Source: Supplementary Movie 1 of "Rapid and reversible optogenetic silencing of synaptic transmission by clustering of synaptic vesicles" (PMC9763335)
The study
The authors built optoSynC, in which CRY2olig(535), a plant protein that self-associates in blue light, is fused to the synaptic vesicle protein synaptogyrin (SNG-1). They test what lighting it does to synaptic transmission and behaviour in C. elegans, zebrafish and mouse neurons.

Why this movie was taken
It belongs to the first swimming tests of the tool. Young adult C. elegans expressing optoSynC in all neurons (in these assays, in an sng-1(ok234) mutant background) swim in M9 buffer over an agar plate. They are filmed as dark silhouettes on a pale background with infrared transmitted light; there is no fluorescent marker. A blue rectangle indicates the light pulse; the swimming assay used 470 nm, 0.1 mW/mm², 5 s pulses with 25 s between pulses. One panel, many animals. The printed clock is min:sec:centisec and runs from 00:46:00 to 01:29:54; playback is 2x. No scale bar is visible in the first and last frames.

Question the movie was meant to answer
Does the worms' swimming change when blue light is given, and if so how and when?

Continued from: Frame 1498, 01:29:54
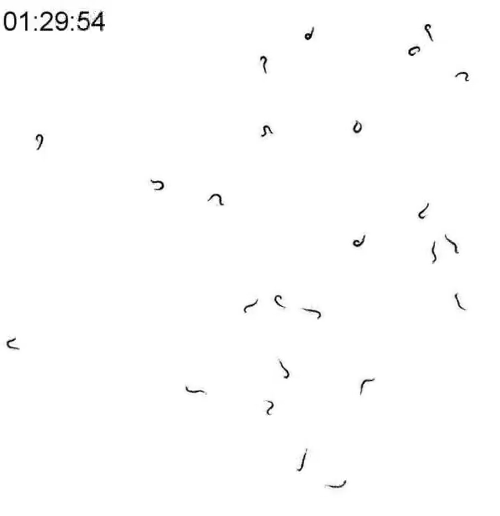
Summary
Swimming depends on motor neurons releasing transmitter fast enough to alternate body wall contraction between the dorsal and ventral sides. From 00:46 to 01:00, without marked light, the worms beat at about 1.5 to 1.7 cycles per second on average, some near 2, despite brief individual coils and pauses. The fusion protein therefore leaves enough transmission for strong swimming.

Blue light runs from 01:00 to about 01:05. The rate is unchanged for the first 1.5 s, falls to about 1.2 by 3.3 s and 0.85 by 5 s. It keeps falling in the dark, to about 0.5 at 4 s and 0.3 from 10 s onward, with no recovery by 01:29:54. Strokes slow but do not shrink: bends stay deep on both sides, and a typical half-cycle lengthens from 0.3 s to more than 1 s. Tight coils and held hooks become longer and more common.

This time course fits CRY2olig linking SNG-1 vesicles and limiting their supply, with links outlasting the light; CRY2-based clusters in cultured cells take minutes to come apart [PMC6406598]. No vesicles were imaged, so that mechanism is inferred. Transmission is impaired, not abolished.

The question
Yes: swimming slows about 1.5 to 3 s after light onset, reaches roughly half speed by the end of the pulse, and settles near a fifth of its starting rate, where it stays for at least 25 s. Displacement agrees. In the last 6 s before the light, 14 of 20 tracked worms moved more than a body length; in 25 s after it, none of 21 did. Fatigue is unlikely, because the rate was steady for the 20 s filmed before the light. LITE-1 is a poor explanation, because in other work ten-fold brighter 470 nm light makes crawling worms about four times faster [PMC12135013]. The companion crawling movie, also of optoSynC animals, shows much slower crawling after light. Still, neither movie includes a non-optoSynC or unlit control, and recovery is not captured.

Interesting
1. Body bends change form as well as tempo. Smooth arcs give way to tight terminal hooks and loops, with the sharpest curvature along the body rising about 1.7-fold. Excitation and cross-inhibition may fail unequally, or the gait may have shifted toward slower, more curved undulation. The shape change is clear, its cause uncertain. Curvature tracking with optoSynC restricted to cholinergic or GABAergic neurons would test this.

2. The hook-shaped worm that lies still before the light is not inert. It is mostly straight with a hooked end until about 2 to 3 s into the pulse, then arches over several seconds and stays folded without beating. It is probably alive and responding to light, since no neighbour touches it as it arches; whether through optoSynC is uncertain. Close-up filming with light-insensitive and *lite-1* controls would help.

3. Some worms coil repeatedly before light, especially one at left-centre. This may reflect variable expression or the *sng-1* background. Confidence is moderate. Compare wild-type, mutant and rescued worms, and correlate coiling with expression.

